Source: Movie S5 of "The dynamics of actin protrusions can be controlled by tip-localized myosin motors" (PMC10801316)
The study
The authors ask how the motor properties of the myosin MYO3A, which is linked to hearing loss, affect actin protrusions. They test a deafness-associated mutation, and chimeras in which the motor and neck of MYO3A are replaced by those of other myosins while the MYO3A tail is kept. Proteins are expressed in cultured cells and filopodia (thin actin-based protrusions) are followed live.

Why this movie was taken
It is the representative live recording for one chimera, MYO10.3A (MYO10 motor and neck on the MYO3A tail), in a transfected COS7 cell. Green is the GFP-tagged chimeric myosin; actin and membrane are not labelled. Single panel, TIRF microscopy, 1 frame per 10 s; no clock is printed. The red circles, line and number 1 are a manual tracking overlay (MtrackJ), added by the authors and not fluorescence. Scale bar (white, top right) 1 µm.

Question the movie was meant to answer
Where is the GFP-tagged chimera over time, and how does the tracked filopodium change in position and length, and at what speed?

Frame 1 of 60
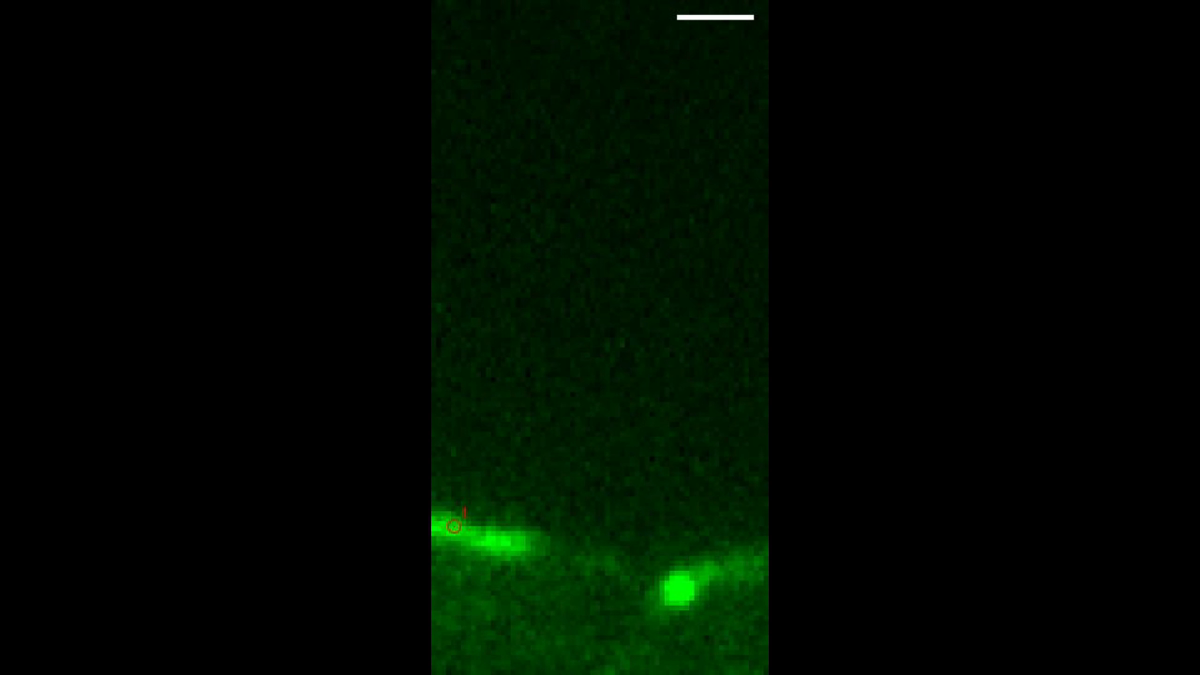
We are looking at the basal margin of a COS7 cell, with dim cytoplasm below and empty substrate beyond it. In a filopodium, bundled actin filaments point their barbed ends toward the tip, where subunits are added, while retrograde flow carries the bundle back toward the cell. The tip therefore advances only when polymerization outpaces this flow. Myosins such as MYO10 and MYO3A use ATP to walk toward barbed ends and so can collect at tips. In other work, the MYO3A tail binds actin through its end and carries cargo such as espin-1. The MYO10.3A chimera keeps that tail but is driven by the MYO10 motor and neck, so the experiment asks how the motor shapes tip localization and protrusion dynamics.

At this moment the chimera is concentrated at the cell edge, well above its diffuse cytoplasmic level. It forms a streak at least 1.5 µm long along the margin, where the authors' track begins, and a compact spot about 0.5 µm across with a fainter arm along the edge. These probably mark clustered barbed ends or filopodial precursors, though a filopodium lying along the margin would look similar. No filopodium yet projects clearly outward. Because actin and membrane are unlabelled, the GFP reports myosin position, and length must be inferred from it.

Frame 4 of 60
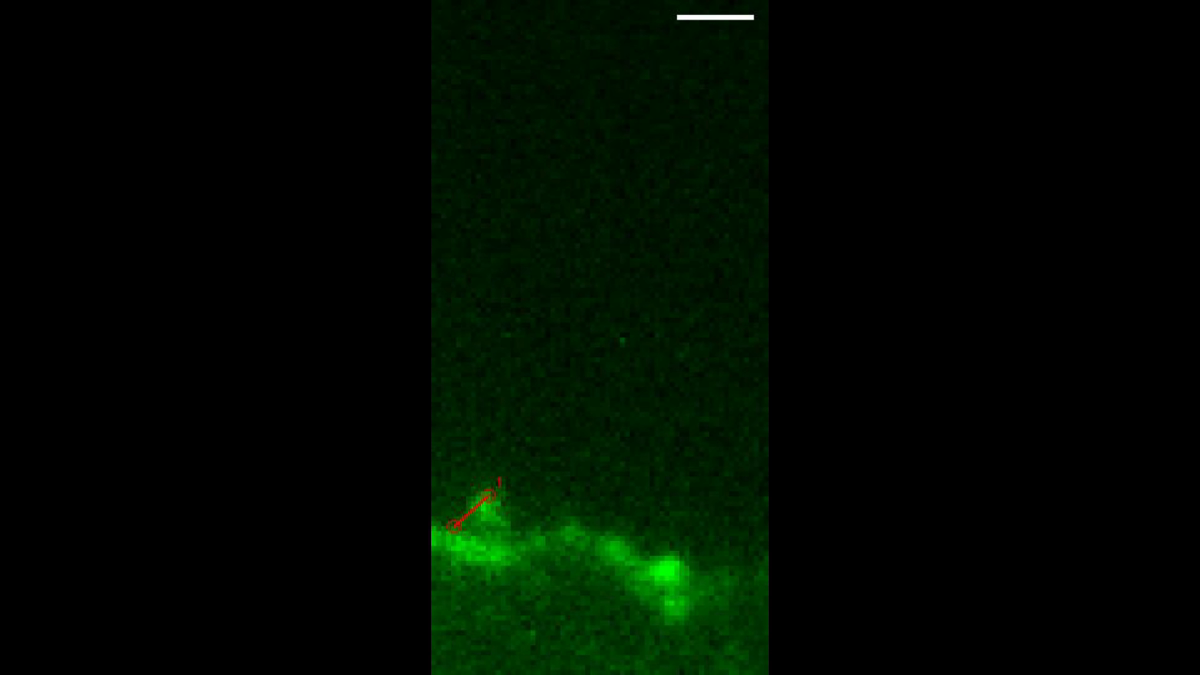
The cell is starting to push out a protrusion at the tracked site, and the chimera is at its front. A short arm of MYO10.3A signal now rises about 0.5 µm from the marginal streak, and the authors' track has moved about 0.6 µm outward. The file holds each recorded image for several frames, so this is the next image, 10 s on, and the tip averaged roughly 60 nm/s. This is net movement of the myosin-marked tip, which probably reflects barbed-end polymerization outpacing retrograde flow. It is slower than MYO10 molecules move inside filopodia in other work, about 250 nm/s at room temperature (PMC5651867), so motors could keep up with the growing end.

The streak it came from has dimmed and spread, while new patches link it to the neighbouring bright cluster. That cluster has shifted outward by about 0.3 µm and now has a second, weaker focus behind it. The chimera is probably redistributing among barbed-end clusters along a remodelling edge, although fresh recruitment or a changed distance between membrane and coverslip could also contribute.

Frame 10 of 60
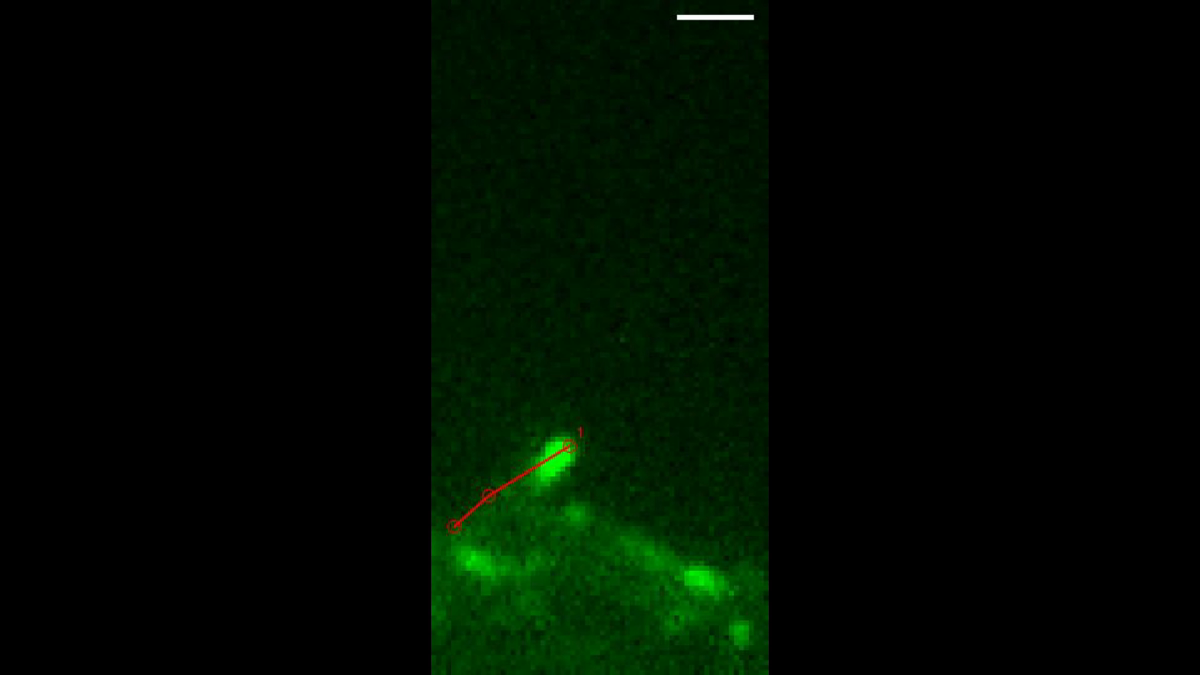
The tracked protrusion now carries a dense cap of MYO10.3A well ahead of the old margin. The cap is about 0.8 µm long and far brighter than the faint signal behind it. This fits motors gathering at the barbed ends faster than they detach or are carried back by retrograde flow, so the MYO10 motor and neck can evidently support tip enrichment with a MYO3A tail. The tracked tip moved another 1.2 µm in 10 s, about 125 nm/s and twice the rate of the first step. Much of that movement runs sideways along the margin, so the path includes sweeping or tilting and the gain in speed is not a pure measure of elongation.

The dim cytoplasmic signal has also spread outward behind the cap, probably because the edge itself is advancing, while part of the original streak remains behind it. The neighbouring bright cluster lies about 0.5 µm farther along the margin, and a separate spot now sits beyond it. Lateral movement of barbed-end clusters could explain this, but so could loss and new recruitment.

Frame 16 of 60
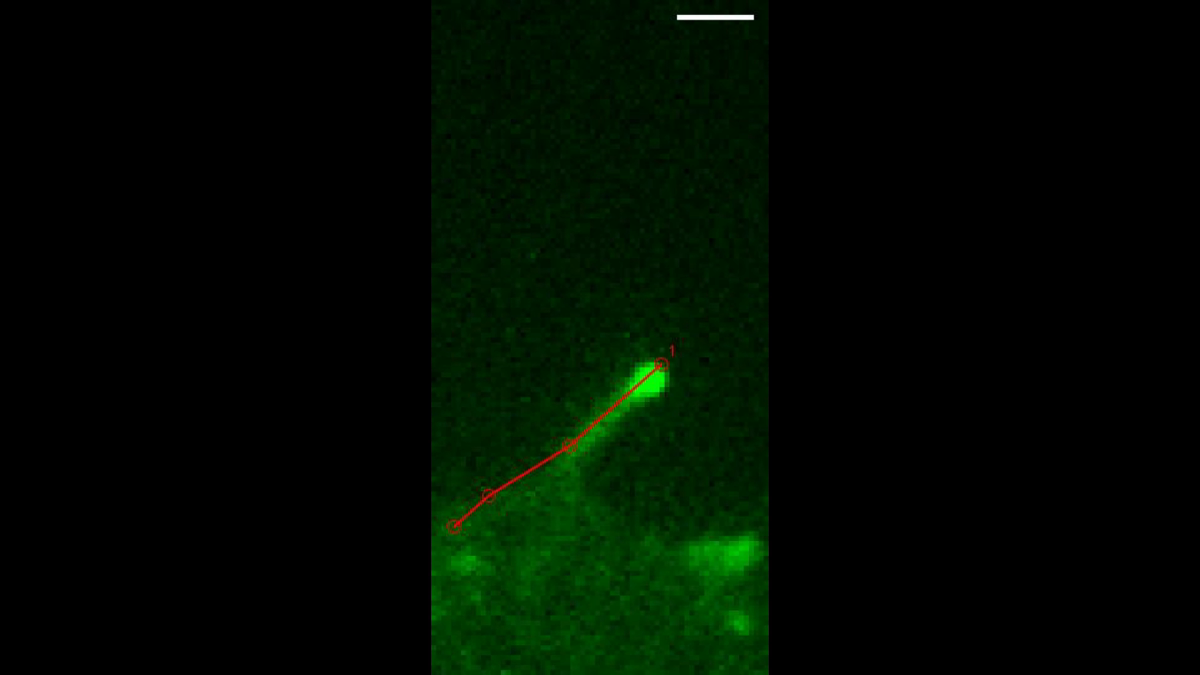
The protrusion is now a clear filopodium, elongating faster than before with MYO10.3A riding at its tip. The tip moved about 1.6 µm in 10 s, averaging 160 nm/s after roughly 60 and then 125 nm/s. The new shaft lies along this latest path, so most of the movement is now true elongation rather than sweeping. At about 2.7 nm per actin subunit, this needs a net gain of around 60 subunits per second on each filament, plus whatever offsets retrograde flow. The speed is like the 160 nm/s reported for elongating filopodia with full-length MYO10 in other work (PMC10790087, PMC11527427).

The chimera has gathered into a rounder cap about 0.5 µm across, trailed by a weaker signal along the shaft. That trail probably combines motors walking tipward, motors carried rearward on actin and freely diffusing protein; 10 s sampling cannot separate them.

Dim cytoplasm now tapers into the filopodium's base, while the original streak has faded further. The neighbouring cluster has shifted and broadened along the edge without sending out a comparable filopodium, so myosin clustering alone does not ensure rapid extension.

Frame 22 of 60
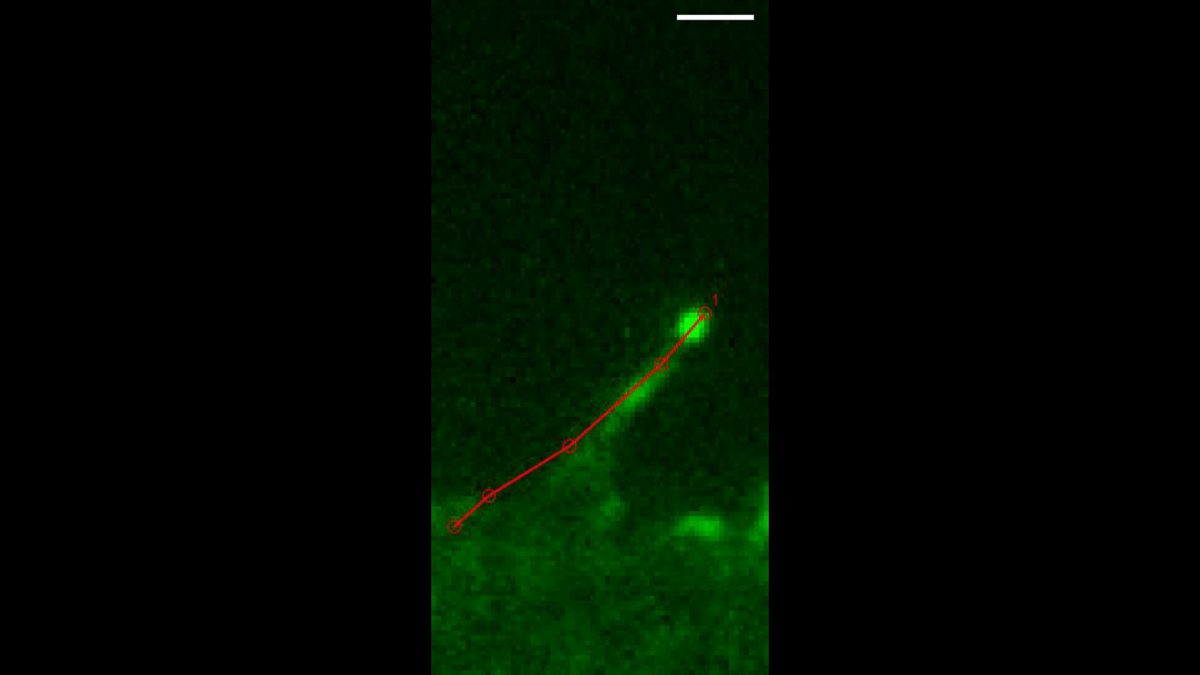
The filopodium is still elongating along nearly the same axis, but more slowly. Its tip gained about 0.9 µm in 10 s, roughly 90 nm/s against 160 nm/s before, so each filament now needs a net gain of a little over 30 subunits per second. Polymerization may have slowed or retrograde flow risen; tip position alone gives only the difference.

MYO10.3A still caps the tip, but the cap has shrunk to about 0.4 µm, and a weaker, elongated patch now sits about 1 µm behind it across a dimmer stretch of shaft. The patch lies slightly behind the cap's former position, so some motors were probably left on the bundle as the tip advanced and perhaps carried back by actin flow. A fresh group walking tipward, or part of the shaft lying closer to the coverslip, would look similar.

The neighbouring cluster has narrowed along the edge, about 0.4 µm farther out, still without a comparable filopodium. A second, upright streak of chimera has appeared beyond it, cut by the edge of the field.

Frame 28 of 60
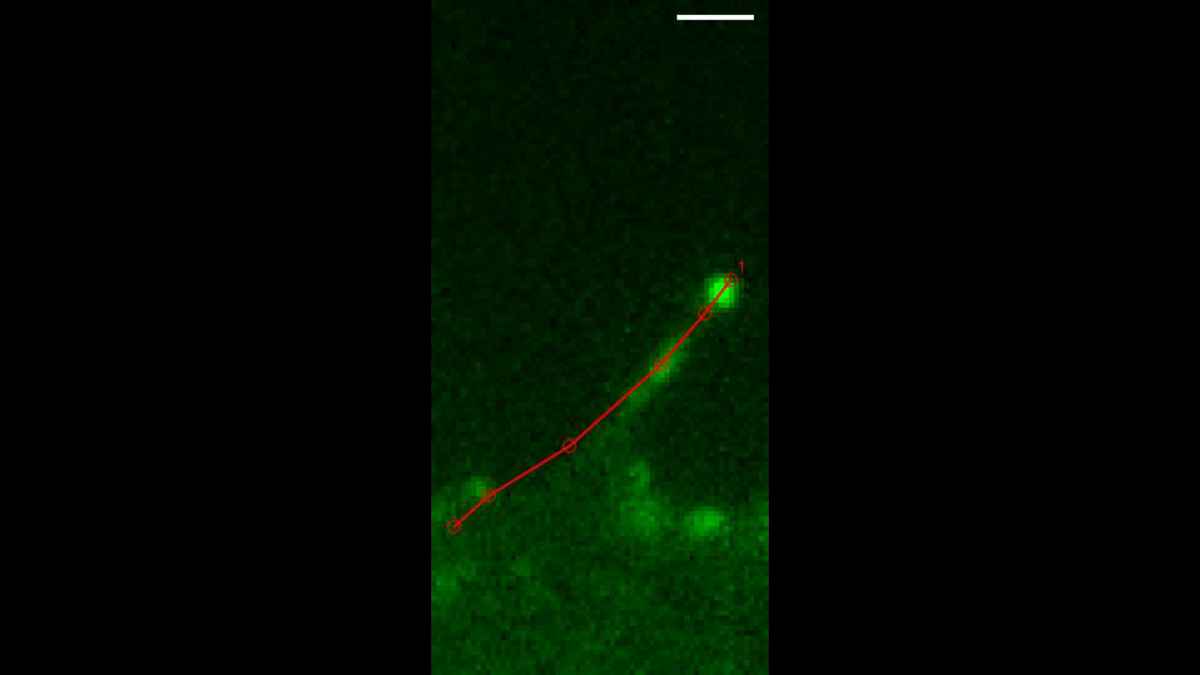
The filopodium keeps elongating but is slowing further. Its tip gained about 0.55 µm in 10 s, roughly 55 nm/s after 160 and then 90 nm/s, so each filament now needs a net gain of only about 20 subunits per second. MYO10.3A still forms a bright cap of about the same size, so tip retention does not depend on rapid extension, and loss of the cap cannot explain the slowdown.

The weaker shaft patch has dimmed and now lies about 0.4 µm farther tipward, trailing the cap by about 1.2 µm. This weakens my earlier suggestion that it was carried back by actin flow. Forward-moving motors, a new group replacing the first, or forward shift of the shaft itself could explain it. Motors moving as fast as MYO10 does elsewhere could cross most of this shaft between images, so the patch need not hold the same molecules.

Near the filopodium's base, patches of chimera have brightened along the margin, and another has appeared near the track's origin. These are probably new or regrouped barbed-end clusters, while the neighbouring cluster remains without a comparable filopodium.

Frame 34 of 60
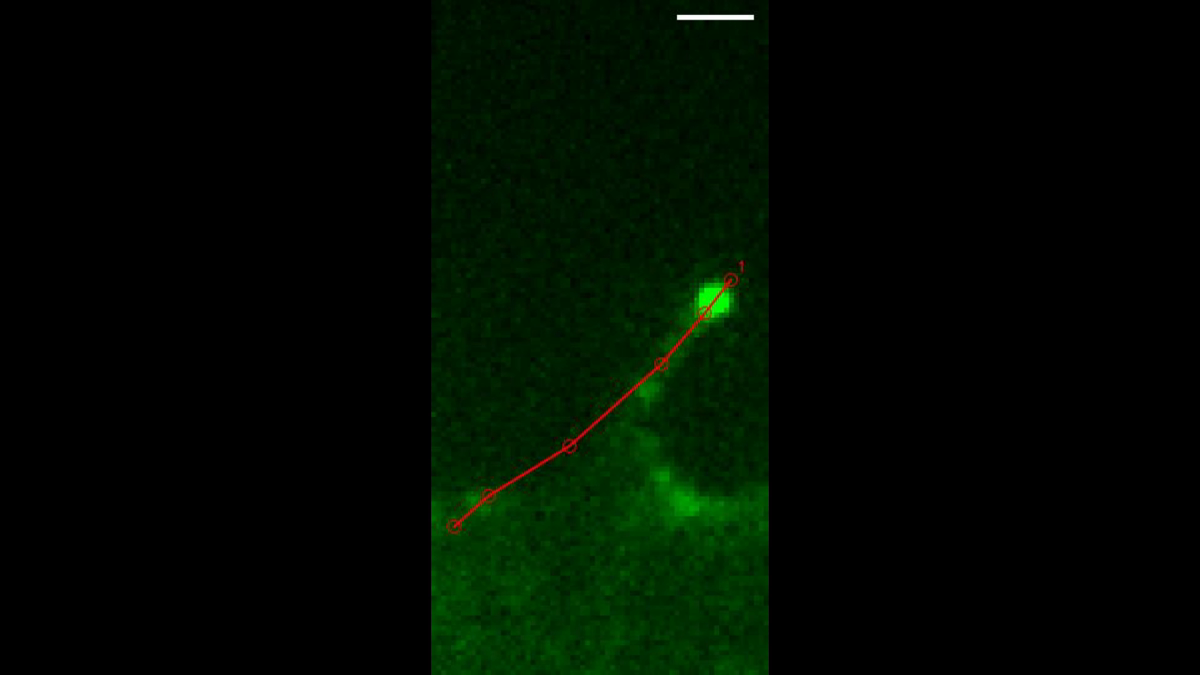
The filopodium has stopped elongating: the MYO10.3A cap now sits about 0.15 µm behind its position 10 s ago, and the authors' track adds no further point. Polymerization and retrograde flow are therefore close to balance. The small rearward shift could be the start of retraction or a slight bend.

The cap has nonetheless become brighter and slightly larger, while the shaft behind it has dimmed. Motors probably kept arriving at a tip that was no longer moving away, although a tip closer to the coverslip would also look brighter in TIRF. Either way, a strong cap is not enough to sustain extension here. A small spot remains on the shaft about 0.3 µm behind the earlier patch. It may be a remnant riding rearward on actin, which would need about 30 nm/s, or a new group.

At the margin beside the base, the separate patches have given way to one continuous band of chimera, probably regrouped along a remodelling edge, still without a second filopodium.

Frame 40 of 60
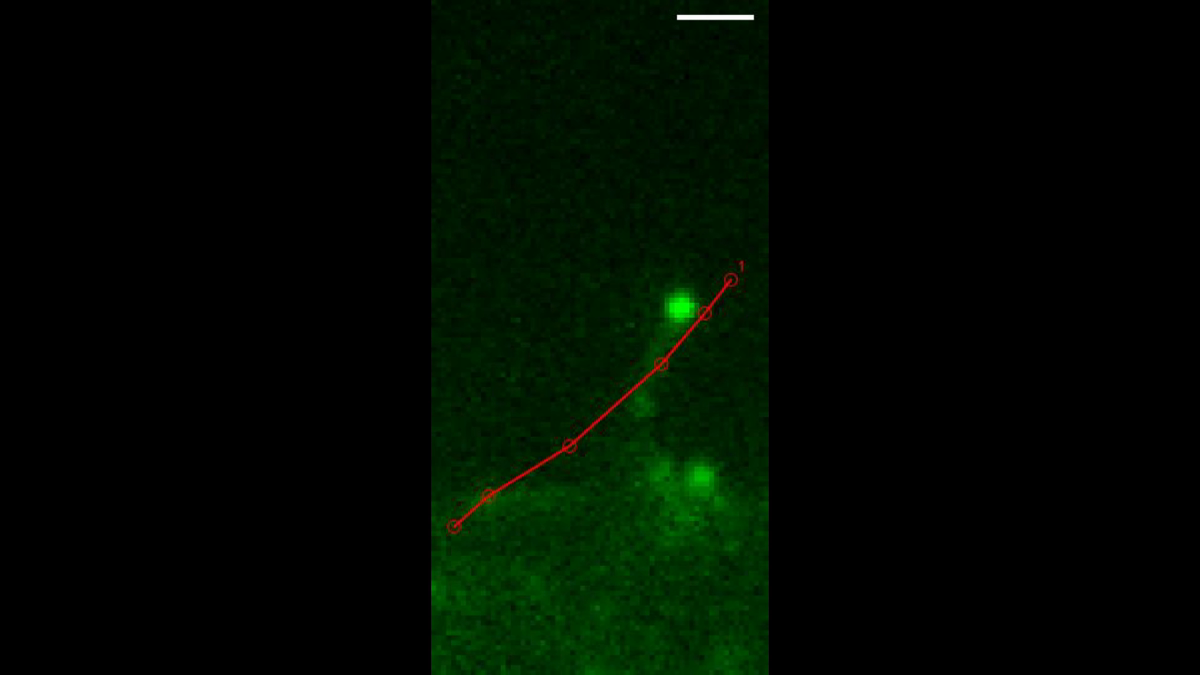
The filopodium has swung sideways and probably begun to shorten. Its MYO10.3A-capped tip moved about 0.45 µm in 10 s, both across its former axis and back along it, and the dim shaft has turned with it, leaving the authors' track. This is probably the bundle pivoting near its base, driven by edge remodelling or loose adhesion, so the whole displacement is not a retraction speed. Shortening accounts for perhaps 0.2 to 0.3 µm of it, or 20 to 30 nm/s, though the unlabelled base is hard to place.

The cap is smaller and dimmer but still dominant, so motors stay at a non-growing tip. Net motor loss or a tip tilted away from the coverslip could explain the dimming. The shaft patch shifted about 0.2 µm rearward yet still lies about 1.4 µm behind the cap, so the two probably moved largely with the bundle.

Beside the base, the continuous band has given way to a compact spot just ahead of the dim margin, with a weaker neighbour. Barbed-end clusters have probably coalesced there, perhaps starting another filopodium, though no shaft is resolved.

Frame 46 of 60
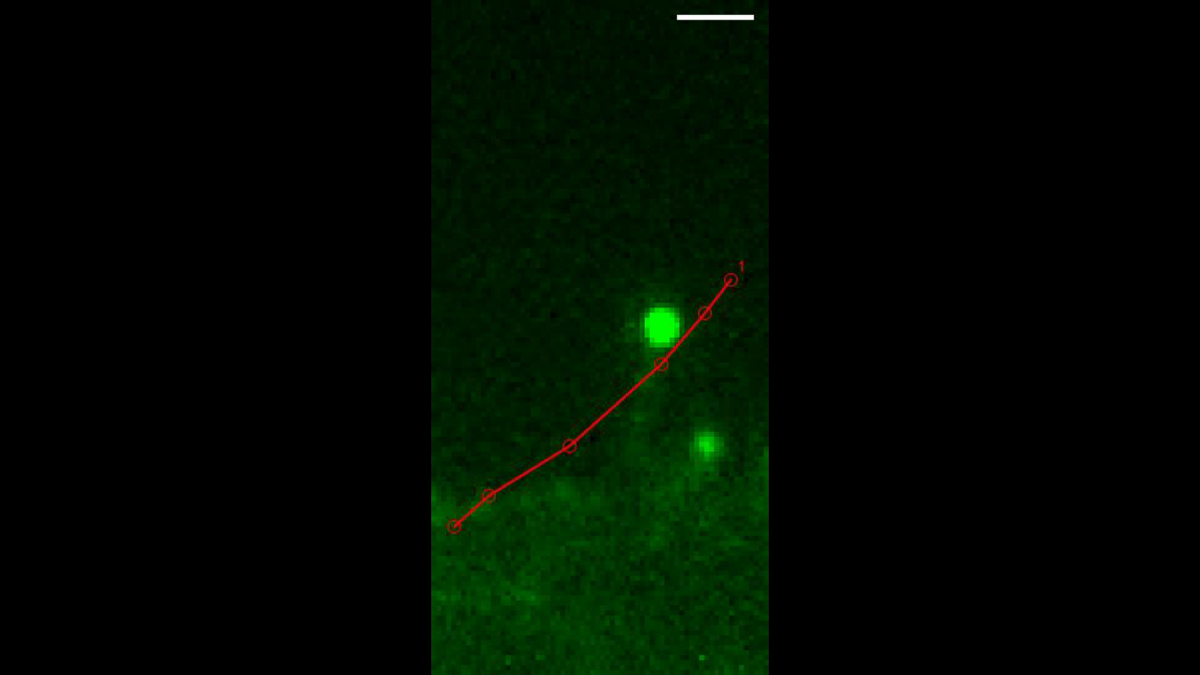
The filopodium now seems to be retracting while still pivoting. Its MYO10.3A-capped tip moved about 0.35 µm back and sideways in 10 s. Roughly 0.3 µm of that lies along the shaft, or about 30 nm/s, close to the 36 nm/s average for retracting filopodia with full-length MYO10 in other work (PMC10790087). Retrograde flow probably now exceeds polymerization, although a bending shaft or an advancing margin could also shorten the visible protrusion.

The cap has become the brightest structure in the field, about 0.5 µm across, while the shaft patch has nearly vanished. The dimming 10 s ago was therefore not the start of steady motor loss. Motors may have moved from shaft to tip, but a dip and rebound this quick would also fit a tip tilting away from the coverslip and settling back in TIRF. Even a strong cap does not prevent retraction.

The compact spot beside the base has moved about 0.4 µm outward, near 45 nm/s, with dim signal trailing toward the margin. This strengthens the case for a second, slower protrusion led by the chimera.

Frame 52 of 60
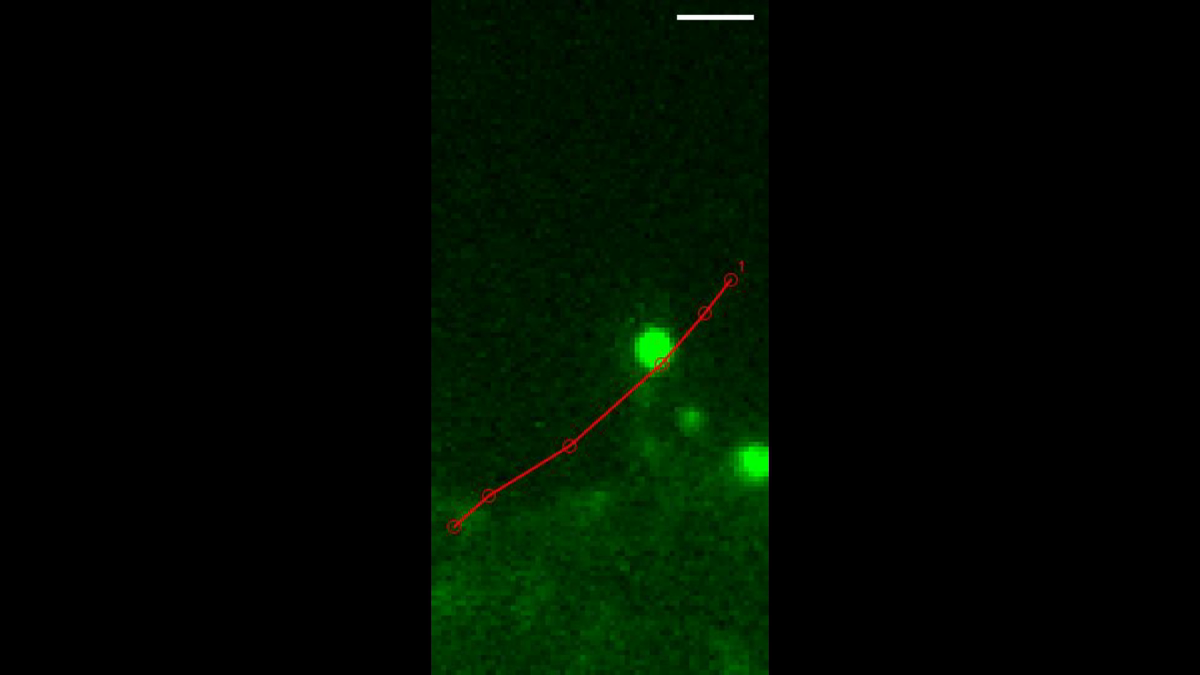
The filopodium is still retracting, and the movement now lies mostly along the shaft. Its MYO10.3A-capped tip fell back about 0.3 µm in 10 s, again close to 30 nm/s, with little further sideways swing. The dim margin near its base has not clearly advanced, which favours real shortening, probably by retrograde flow exceeding polymerization. The cap remains about 0.5 µm across and very bright, so the chimera is carried back with the tip and is not shed. Only faint patches mark the shaft.

The spot beside the base has moved another 0.4 µm or so outward and sideways at a similar 40 nm/s, yet has dimmed. If it is the same cluster, it continues as a slower protrusion with fewer motors, or with its tip lifting from the coverslip. A far brighter cluster has appeared beside it, cut by the field edge. It probably swept in from outside, where a faint edge signal lay before, although the first spot moving there and a new one forming cannot be excluded.

